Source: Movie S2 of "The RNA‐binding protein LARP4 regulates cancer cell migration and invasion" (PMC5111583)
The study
The authors deplete LARP4 with siRNA, or overexpress normal and cancer-associated mutant forms, in human cancer cell lines, and examine cell shape and behaviour.

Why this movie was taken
It belongs to a random motility assay, in which sparsely plated single cells are filmed and tracked by hand. According to the legend these are PC3 prostate cancer cells on Matrigel-coated wells; a companion movie with the same design shows MDA-MB-231 breast cancer cells, and the labels in the frames do not name the cell line. Three panels, left to right: control siRNA (siControl), LARP4 siRNA 2 (LARP4-2) and LARP4 siRNA 4 (LARP4-4), two different siRNAs against the same gene. The images are greyscale transmitted light with no fluorescent marker. Medium was changed from 0.1% to 1% serum just before filming. One frame every 10 min for 16 h (97 frames), clock at top left, 10X objective, scale bar 50 µm.

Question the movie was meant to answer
Does depleting LARP4 change how individual cells move over 16 h, and if so, how?

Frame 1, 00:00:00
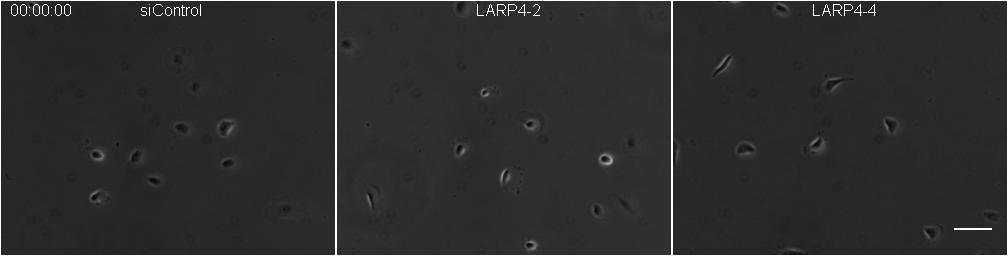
These are isolated human cancer cells, PC3 prostate cells according to the legend, attached to Matrigel, a laminin- and collagen IV-rich matrix that cells grip largely through integrins. To crawl, such a cell pushes out a front by actin polymerisation, anchors it with new adhesions, and retracts its rear by actomyosin contraction. With few neighbours to collide with, each cell's path mostly reflects its own polarity and adhesion turnover. The step from 0.1% to 1% serum supplies growth factors and lipids that generally stimulate Rho-family GTPases and migration. LARP4 is known from other work to bind poly(A) RNA and poly(A)-binding protein and to protect mRNAs from deadenylation [PMC7413741], so its loss could act on motility indirectly, through the proteins a cell makes. It also binds the actin cross-linker filamin A, and its knockdown about doubled the speed of HEK293A cells [PMC10164935], so a direct cytoskeletal route is possible too.

At time zero the control cells are mostly compact and oval, about 20 µm long, with little sign of a front or tail. The LARP4-2 cells are mixed: several are small, one is rounded and strongly refractile, so weakly spread or possibly in mitosis, and a few are elongated. The LARP4-4 cells are more often angular, spindle-shaped or drawn out into a tail, suggesting greater spreading and polarity. With only a handful of cells per panel, this shape difference is tentative, and a single frame says nothing yet about speed or persistence.

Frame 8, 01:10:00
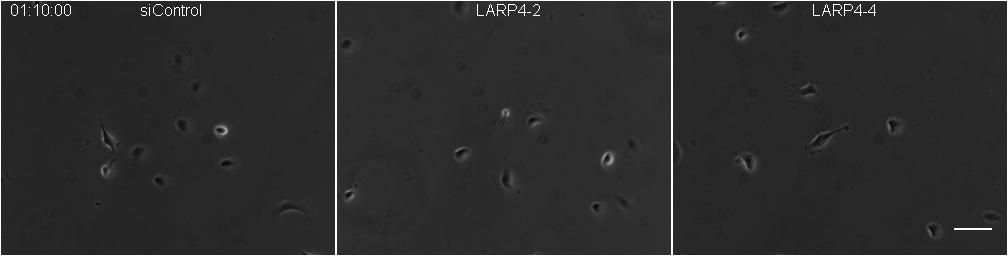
Cells in all three conditions are already crawling, but only some of them. In siControl, two neighbours carry most of the movement: they shift roughly 25-40 µm, closing the gap between them from about 55 to 40 µm, and one stretches from a compact oval into a spindle. Most other controls barely move; one pulls in its margins and rounds up, through adhesion loss or mitotic entry. In LARP4-2, a small cell keeps thin protrusions ahead of it, and its body follows as they swing round, travelling about 40 µm. A neighbour sweeps a thin lamella around itself but gains little ground, so protrusion without stable polarity. The refractile cell stays rounded without dividing, which weakens mitosis but does not exclude it.

In LARP4-4, two cells cover about 40-45 µm, while another stretches to some 60 µm without much displacement, probably with adhesions holding both ends. Spindles shorten and compact cells elongate within tens of minutes, so the starting shape difference was partly a snapshot of a cycle. A larger mobile fraction after LARP4 loss is possible but unproven.

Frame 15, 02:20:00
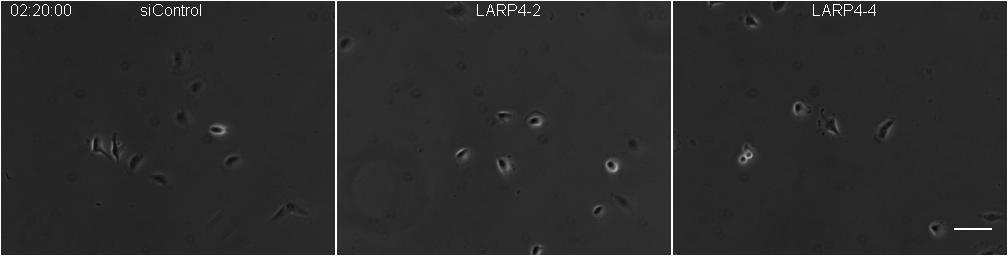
A LARP4-4 cell completes the first division in the film: it retracts its margins and is round and refractile by 01:30, then cleaves into two bright daughters by 02:10. Rounding therefore came about 40 min before cleavage, so at least one depleted cell can still divide. The refractile LARP4-2 cell, rounded throughout without cleaving, is more probably poorly attached or arrested than in normal mitosis. The bright control is also undivided and is now more oval.

Elsewhere in LARP4-4, the long cell draws its body into its process by about 02:00, so adhesions at that tip probably held while its rear released. Its neighbour rounds at 01:30, respreads within 10 min and extends toward it, then rounds again when nearly touching, possibly contact inhibition.

Two controls slip past each other, one moving about 30 µm, and most others stay put. LARP4-2 cells change shape often but gain little ground, so the two siRNAs do not yet agree on greater motility.

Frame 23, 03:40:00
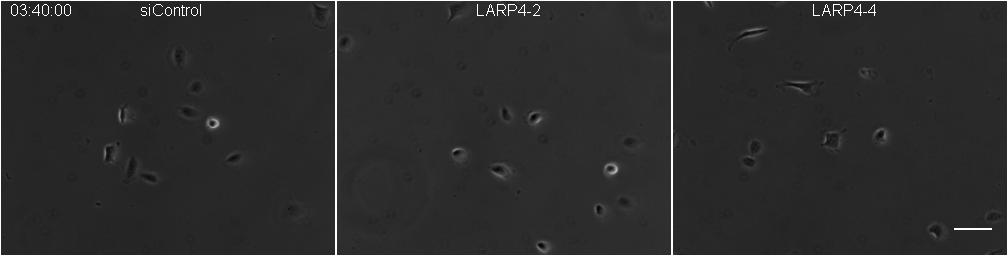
In LARP4-4, the two neighbours that met earlier now separate, which strengthens the contact-inhibition reading. The rounded cell re-extends and reaches toward its neighbour at 02:30, then swings its axis away by 02:50. It rounds briefly at 03:10 and re-elongates sideways into a spindle about 30 µm from its start. Meanwhile the neighbour flattens and keeps re-forming short protrusions without a lasting front. Another LARP4-4 cell stretches from a polygon into a spindle roughly 50 µm long. The daughters lose their refractility and respread over about an hour, so their adhesions rebuild after division, but they stay side by side.

Two controls also part, from about 25 to 55 µm, so moving away from a neighbour does not depend on LARP4 loss. The refractile control is now round, possibly entering mitosis. In LARP4-2, most cells reshape with net shifts of about 10 µm or less, and the refractile cell still has not divided. The two siRNAs therefore still disagree on motility.

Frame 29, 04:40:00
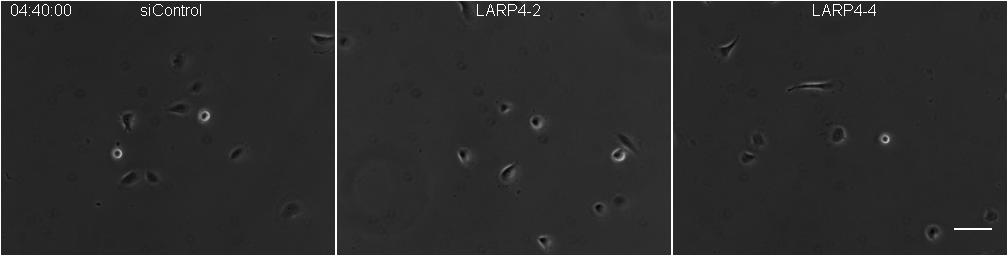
A LARP4-4 spindle shows a full stretch-and-release cycle. Its body advances about 15 µm while a thin trailing process stays anchored, drawing the cell out to about 80 µm by 04:20. Between 04:30 and 04:40 the tail shortens by about 20 µm, probably as actomyosin pulls the rear adhesions free. Another LARP4-4 cell shortens, then re-elongates about 30 µm away. A third becomes tightly round by 04:10, probably entering mitosis, and has not cleaved after 30 min. A small cell or fragment leaves the field, covering about 100 µm in 20 min, so it is probably drifting rather than crawling.

The refractile LARP4-2 cell deforms and shifts about 20 µm to meet an elongating neighbour, making the earlier mitotic-arrest idea less likely. Two others near each other at 04:20, then separate.

One control rounds by 04:40. The brighter control stays undivided after alternating oval and round, weakening its mitosis reading, while a control at the field edge moves about 35 µm. Speed already separates LARP4-4 from control: cells shift about 0.56 µm/min between frames so far, against 0.21. LARP4-2 cells (about 0.38) also outpace controls frame to frame but move back and forth, ending each hour no further away.

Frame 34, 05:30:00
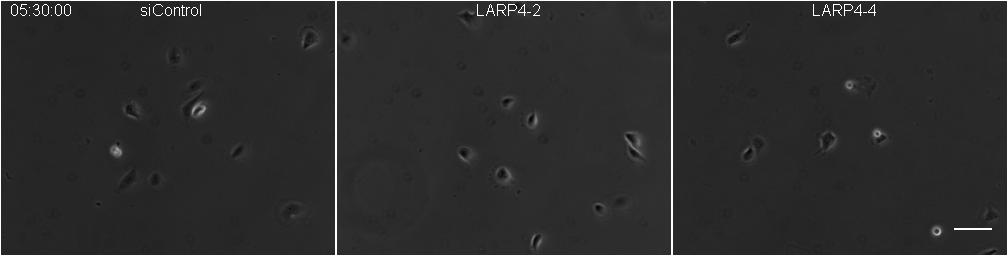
In LARP4-4, the long spindle resolves its tension into movement: by 05:20 its body bunches into a bright, rounded mass at the rear, behind a broad, flat front. By 05:30 the whole cell lies roughly 50-60 µm from where it was at 04:40. Its rear adhesions have probably failed under actomyosin pull while the front held. The upper spindle also stretches to about 50 µm by 05:10, then shortens within 10 min. The round LARP4-4 cell changes form around 05:20, with a spread part beside a small bright one. I cannot tell respreading with a bleb from an uneven cytokinesis. Another depleted cell has been round since 05:00.

In LARP4-2, the refractile cell and its neighbour stay in contact while they swivel and swap positions, and the refractile cell spreads into an elongated form, so it is not arrested in mitosis. Here contact causes no prompt separation, so contact inhibition is not universal.

The round control turns irregular at 05:30, possibly starting to cleave. Another control extends against the bright one, while most controls gain little ground.

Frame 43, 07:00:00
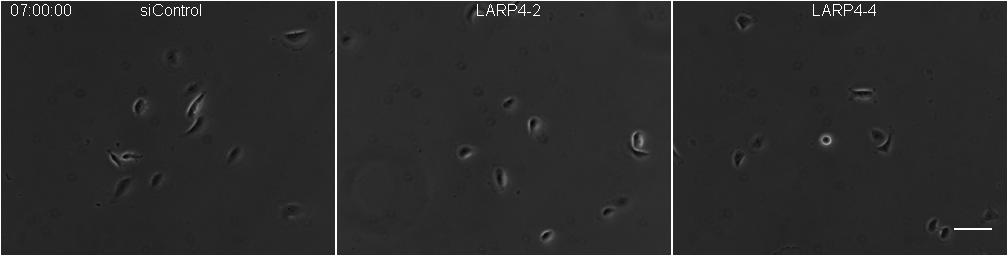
Three cells complete division in this interval, so proliferation and crawling overlap in the assay. The round control cleaves by about 05:40-06:00, and its daughters respread into parallel spindles by 06:30. In LARP4-4, the unresolved bright body flattens by 06:20 into a cell comparable to its partner, favouring cytokinesis with staggered respreading over a bleb. The depleted cell round since 05:00 becomes two respread daughters by 06:40; the small refractile body passing it is probably drifting. Rounded cells gain no ground, so mitosis will lower their tracked speed.

The polygonal LARP4-4 cell retracts its tail by 06:20, pulls in to leave short marginal spikes, probably retraction fibres, and is tightly round by 07:00, so probably entering mitosis. The cell with the broad front carries its body about 35-40 µm into it by 06:00, then loses that direction and ends as a crosswise spindle.

The LARP4-2 pair stays in contact, and other LARP4-2 cells mostly reshape nearly in place, so the two siRNAs still disagree on motility.

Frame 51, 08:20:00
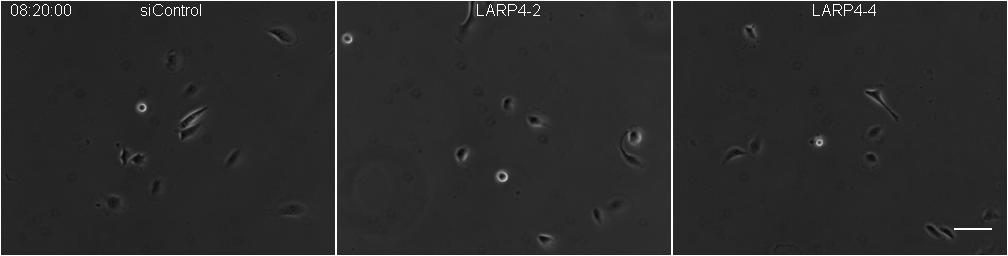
Cells in all three conditions now pull in and round up, pausing crawling, probably to enter mitosis. A control cell is tightly round and refractile by 07:50. Two LARP4-2 cells follow by 08:10, one of them still a spindle at 07:50, so detachment and cortical tightening took 20 min at most. None has cleaved. The LARP4-4 cell round at 07:00 stays put until 08:00, then becomes uneven at 08:10; by 08:20 its refractile part is smaller, with a small dark body beside it. Cytokinesis with one daughter spreading first, as in the earlier LARP4-4 pair, fits best, though blebbing is not excluded.

A LARP4-4 spindle repeats stretch-and-release: it reaches about 70 µm by 07:30, trails a thin process at 07:50 and has withdrawn it by 08:10. It then carries its broad end on that former tail side, so polarity probably flipped. Two touching LARP4-4 cells separate to about 35 µm.

In LARP4-2, the partner of the long-refractile cell stretches into a curved process around it, contact still maintained. Since 04:00, cells under both siRNAs have shifted about twice as far between frames as controls, roughly 0.5 against 0.2 µm/min, but much of that is reshaping and reversal rather than travel.

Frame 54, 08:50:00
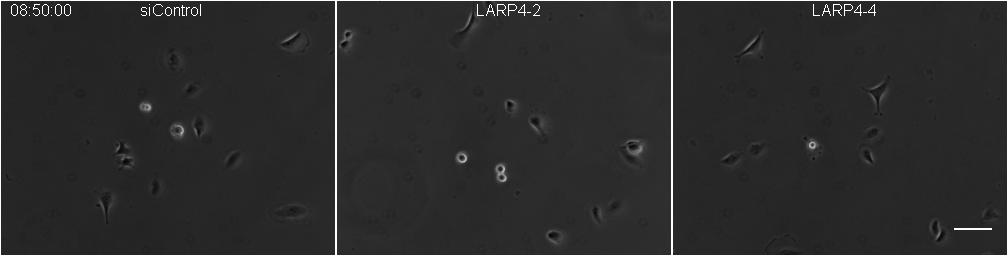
Both rounded LARP4-2 cells now divide, confirming mitotic entry: one shows two bright daughters by 08:40 and the other elongates at 08:40, then separates into two by 08:50. Cleavage thus came roughly 30-40 min after rounding, similar to the earlier LARP4-4 division, so these depleted cells show no obvious mitotic delay. A third LARP4-2 cell rounds by 08:40. The control round since 07:50 becomes two-lobed at 08:50, probably starting cytokinesis.

The small refractile LARP4-4 body, nearly two hours after rounding, is now ringed by a flat, speckled skirt that changes sides between frames. A sister daughter starting to spread around it fits the body's reduced size, while blebbing or fragmentation, perhaps apoptosis, remains possible.

A control spindle collapses into a rounded body within 20 min as its neighbour moves clear; a dim rim suggests it may still be partly attached. A LARP4-4 spindle withdraws its process by 08:30, then re-extends as a three-pronged cell, so competing fronts have replaced one axis. Collapse of a long axis is therefore common to control and depleted cells.

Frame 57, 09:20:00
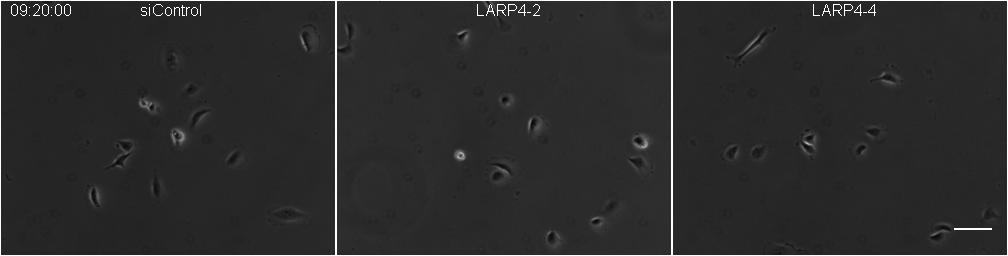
The small refractile LARP4-4 body now shows a partner: a flat process emerges beside it at 09:00-09:10, and by 09:20 two flattened bodies lie together. Delayed respreading after division fits, though a flattened neighbour is not formal proof of cytokinesis. The LARP4-2 daughters lose refractility within 10 min and are flat by 09:10, so their adhesions rebuild faster than those of the first LARP4-4 pair. The control completes cleavage by 09:10, over an hour after rounding; with single examples this says little about LARP4. The third rounded LARP4-2 cell shows no second body.

The three-pronged LARP4-4 cell collapses to a bright, round body by 09:10 and respreads within 10 min about 25-30 µm toward one former prong, so probably only that side's adhesions held while contraction freed the others.

The long-contact LARP4-2 pair begins to part. A control also advances about 20 µm behind a broad lamella, so sustained crawling does not require LARP4 loss.

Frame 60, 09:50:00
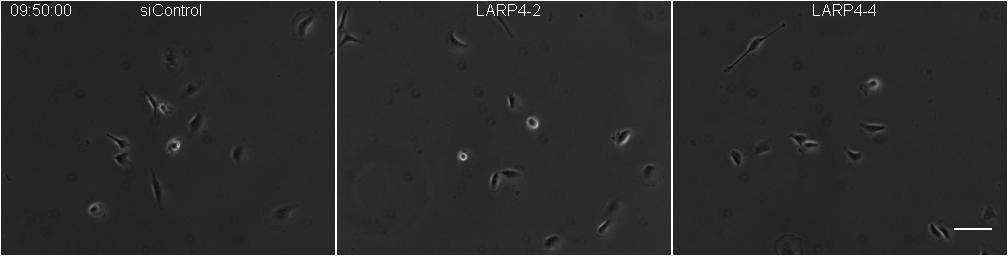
Long axes produce little travel here, because a cell held at both ends pulls against itself. The LARP4-4 spindle lengthens from roughly 75 to 100 µm as processes extend from both ends and thin, while its body bunches in the middle and barely moves. Probably opposing fronts both hold, and neither end's adhesions have failed yet. The formerly three-pronged LARP4-4 cell reorganises into a single spindle by 09:30, swings its axis upright, then collapses into a round, refractile body by 09:50.

A LARP4-2 cell and a control also round up within about 10 min, possibly entering mitosis. Rounding alone is a weak sign, since the bright control respreads by 09:30 and is round again by 09:50. The third LARP4-2 cell shows no second body after 70 min, past the 30-40 min of its neighbours, but its round body has narrowed from about 17 to 14 µm, the size of a single round daughter elsewhere in this movie. It may have divided with its sister hidden beneath it; delay or poor attachment also fit.

One new control daughter stretches out while its sister remains compact. Two LARP4-2 neighbours part from about 30 to 55 µm, so cells that stayed in contact for hours can still move apart.

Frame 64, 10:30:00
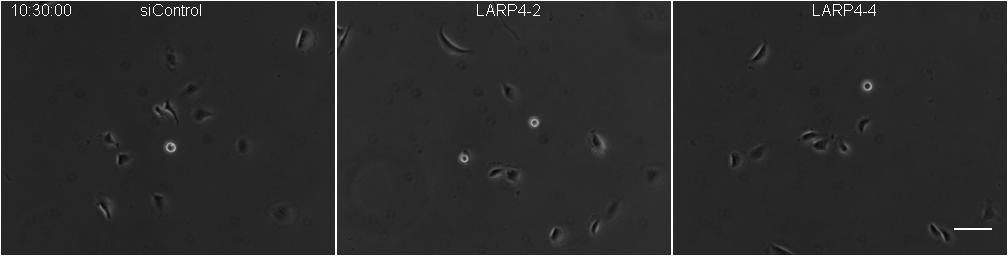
The 100 µm LARP4-4 spindle now shows that release need not mean travel. Its opposing processes mostly hold until 10:00, then both retract within 10 min, leaving a compact body near its former midpoint. Both ends' adhesions probably failed almost together under actomyosin tension, so the pulls largely cancelled. The cell turns triangular, then re-forms a spindle by 10:30, about 10 µm away.

A LARP4-2 cell does the opposite, crawling sideways to its long axis by about 30-35 µm in steady steps, with small irregular protrusions along its advancing side. One broad, stable front thus outperforms two competing ends. Nearby, another LARP4-2 cell grows from a compact crescent into a curved body nearly 60 µm long, so marked stretching is not confined to LARP4-4.

The LARP4-4 cell and the bright control become tightly round by 10:00 and 10:10, possibly in mitosis; neither cleaves. A control rounded at 09:50 respread within 10 min, excluding normal division. The third LARP4-2 cell is still a small round body after about 110 min, with a dark, flat edge beside it from 10:20, as expected if a sister is starting to spread.

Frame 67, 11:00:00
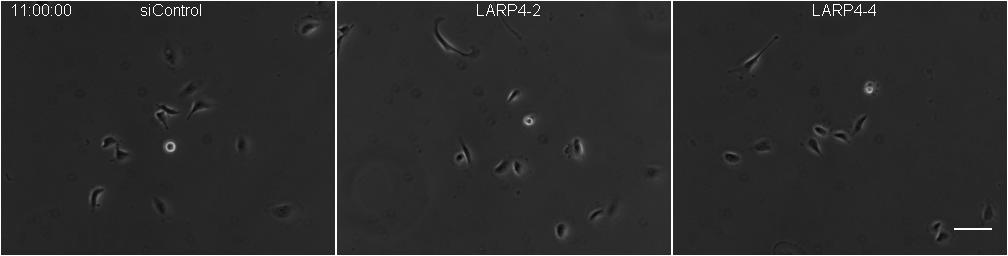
Fan-like crawling persists in LARP4-2: the sideways-moving cell spreads a thin lamella ahead of itself at 10:40, with its rear drawn into points. By 10:50 those points are gone and the body has followed, totalling about 25-30 µm over the half hour. Probably rear adhesions released while the broad front held, strengthening the single-front reading. The LARP4-4 spindle repeats the contrast, roughly doubling to 80 µm while its body shifts only 10-15 µm. The curved LARP4-2 cell also lengthens, with a small fan-shaped front now at its far tip.

The third LARP4-2 cell, round since 08:40, has a flat process beside it at 10:50, and by 11:00 an elongated body lies beside a small compact one. Staggered respreading of daughters fits; the LARP4-2 cell round since 09:50 stays round. The round LARP4-4 cell becomes uneven at 10:50 but does not resolve into two clear daughters, so cytokinesis and blebbing both remain open.

A control spindle rounds at 10:40, respreads within 10 min and shifts about 20 µm, which fits transient detachment, not mitosis.

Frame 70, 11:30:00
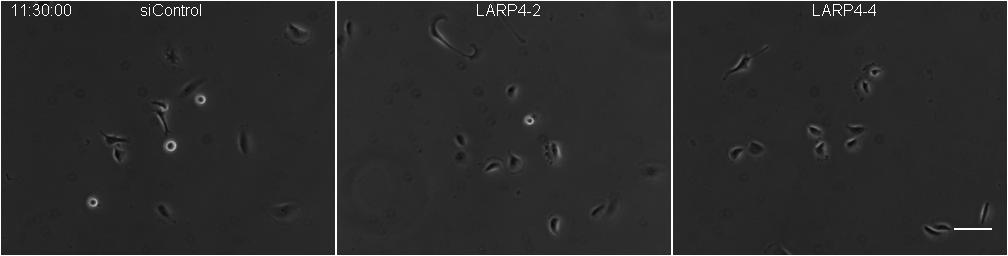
Mitosis and crawling again run side by side. The uneven LARP4-4 cell left open earlier does divide: two joined bodies appear by 11:10, elongate among short spikes, probably retraction fibres, and lie about 25 µm apart as flattened cells by 11:30. Cleavage came at most about 70 min after tight rounding. The third LARP4-2 cell also yields two separate, flat bodies, so it divided, though when it cleaved is unclear; the other round LARP4-2 cell stays round.

Two more controls lose their spread shape and are round by 11:20, joining the bright one, still uncleaved 80 min after rounding. Any of the three may be mitotic, and such pauses lower tracked speed.

The LARP4-2 fan-like cell advances another 30 µm or so behind its ragged lamella, a persistent single polarity. The curved LARP4-2 cell shows the opposite: it is drawn out to about 85 µm, with a crescent-shaped front at each end and a narrowing waist. Probably two fronts crawl apart and neither end lets go. The LARP4-4 spindle's body moves only about 13 µm; its trailing tip holds until 11:20, then withdraws about 20 µm, probably as rear adhesions fail.

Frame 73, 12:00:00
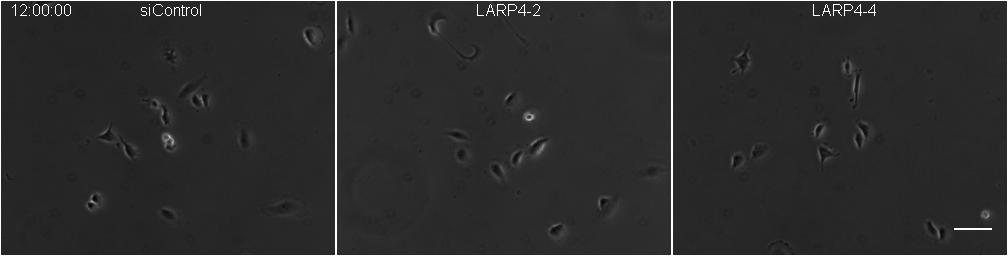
All three round controls were in mitosis. Two are two-lobed by 11:40, separate into daughters by 11:50 and are losing their refractility by 12:00, as adhesions re-form. At least one had rounded only around 11:20, so it probably cleaved within about half an hour. The third stays a smooth sphere until 11:50, then becomes a lobed cluster nearly two hours after rounding; cytokinesis with blebbing fits best, but an uneven or multipolar division is possible. The remaining round LARP4-2 cell shows no separate daughters.

The long LARP4-2 cell is now two lobes joined by a thread: a compact, bright body and a hooked, flat front some 70 µm apart. Probably both fronts keep pulling and the cytoplasm between them drains away.

The new LARP4-4 daughters are already motile: one stretches to about 50 µm, while the other rounds briefly, respreads and ends some 35 µm away, less than an hour after cleavage. A LARP4-4 spindle withdraws its upper process by 11:40 and becomes many-pronged nearly in place, its single axis lost. Another rounds by 11:40 and stays round, possibly entering mitosis.

The LARP4-2 fan-like cell slows to about 20 µm, turns its axis and loses its ragged lamella beside a neighbour, perhaps through contact.

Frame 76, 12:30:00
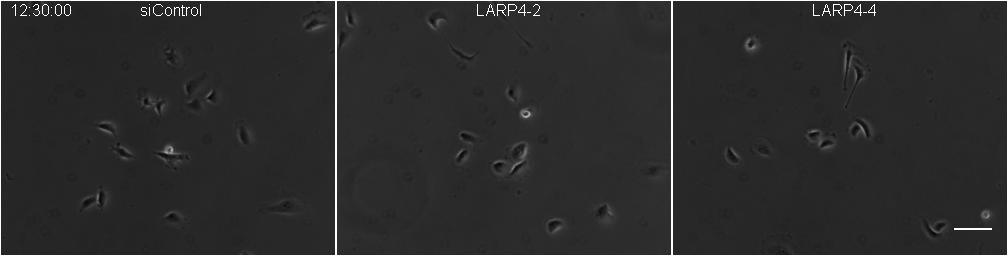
The control's lobed cluster resolves unevenly. A compact, round, refractile body about 13 µm across stays on top, while the lower part spreads with a ragged margin by 12:10 and becomes a spindle about 45 µm long by 12:30. Unequal division or staggered respreading of daughters fits, as in the depleted pairs seen earlier; persistent rounding could also mean the smaller body is dying. The other two control pairs flatten normally as adhesions re-form, one by 12:10 and one by 12:20.

In LARP4-4, two neighbours show two ways to lengthen to about 65 µm. One extends from both ends. In the other, the tail tip stays fixed while the body moves about 25 µm away, as expected if the front pulls against rear adhesions that have not released. The many-pronged cell regains a single axis by 12:10, then is tightly round by 12:30, possibly in mitosis or transiently detached.

In LARP4-2, the thread joining the two lobes of the long cell thins further, and the hooked end straightens, so its front is weakening. Another LARP4-2 cell spreads a ragged margin and withdraws it with little travel, and the round one still shows no separate daughters.

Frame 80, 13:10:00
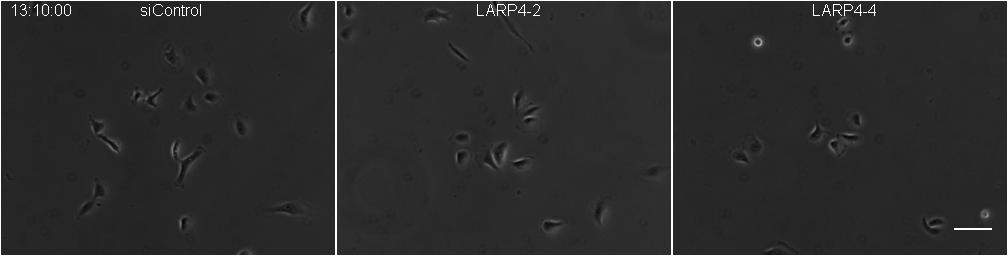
A LARP4-2 cell tears itself in two. The thread between its lobes is last visible at 12:40 and gone by 12:50; the larger lobe spreads away, leaving a separate sliver about 40 µm long. It had not rounded first, so this is probably traction-driven fission rather than mitosis. In Dictyostelium, leading edges can tear a cell apart outside the cell cycle [PMC2645504]. Whether the sliver has a nucleus cannot be seen.

Two late-spreading bodies resolve. In siControl, the compact refractile body stays round until about 12:50, then flattens into a curved spindle beside its pronged sister by 13:00-13:10, so staggered respreading fits better than a dying daughter. In LARP4-2, the cell round since 09:50 gains a dark flat body beside it at 13:00 and gives way to two slender cells by 13:10. That is over three hours after rounding, but its round body had narrowed since 10:30, so it may have cleaved early and respread late.

In LARP4-4, both long neighbours collapse in turn. One withdraws its anchored tail by 12:40 while its body holds; the other, about 75 µm long, contracts by 12:50 into a round body near its upper end. Probably each rear released from a better-anchored front. The other rounded LARP4-4 cell loosened at 12:40 and is tightly round from 12:50, possibly mitotic.

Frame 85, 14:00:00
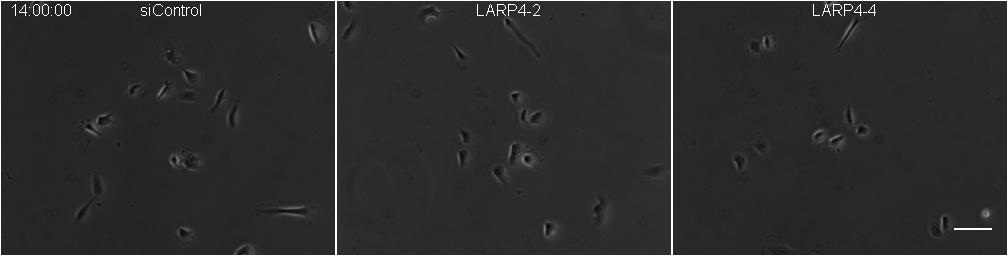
The LARP4-4 cell left as possibly mitotic was dividing: the tightly round body becomes two-lobed by 13:30, and its daughters lose refractility and flatten side by side by 14:00. Cleavage came about 40 min after it last tightened, close to the first LARP4-4 division, so the slower ones are not a uniform LARP4-loss effect. Its neighbours at the field edge re-extend into long, slender shapes.

In siControl, the late-respreading daughter and its sister stay elongated side by side until 13:40, then both collapse within 10 min. By 14:00 one is compact and the other a ragged, spread cell, probably after adhesion release under actomyosin tension. Two other controls lengthen into spindles with little travel, one to about 80 µm, so long cells are not unique to depletion.

In LARP4-2, the late-dividing cell's two products persist as separate bodies, supporting division, while the torn-off sliver stays attached and nearly in place. Below them, touching cells part: one moves about 20 µm to meet a nearly stationary neighbour, which is round and refractile by 14:00, while the other retreats about 25 µm. Contact-induced rounding or mitotic entry both fit. Controls now shift between frames nearly as far as depleted cells.

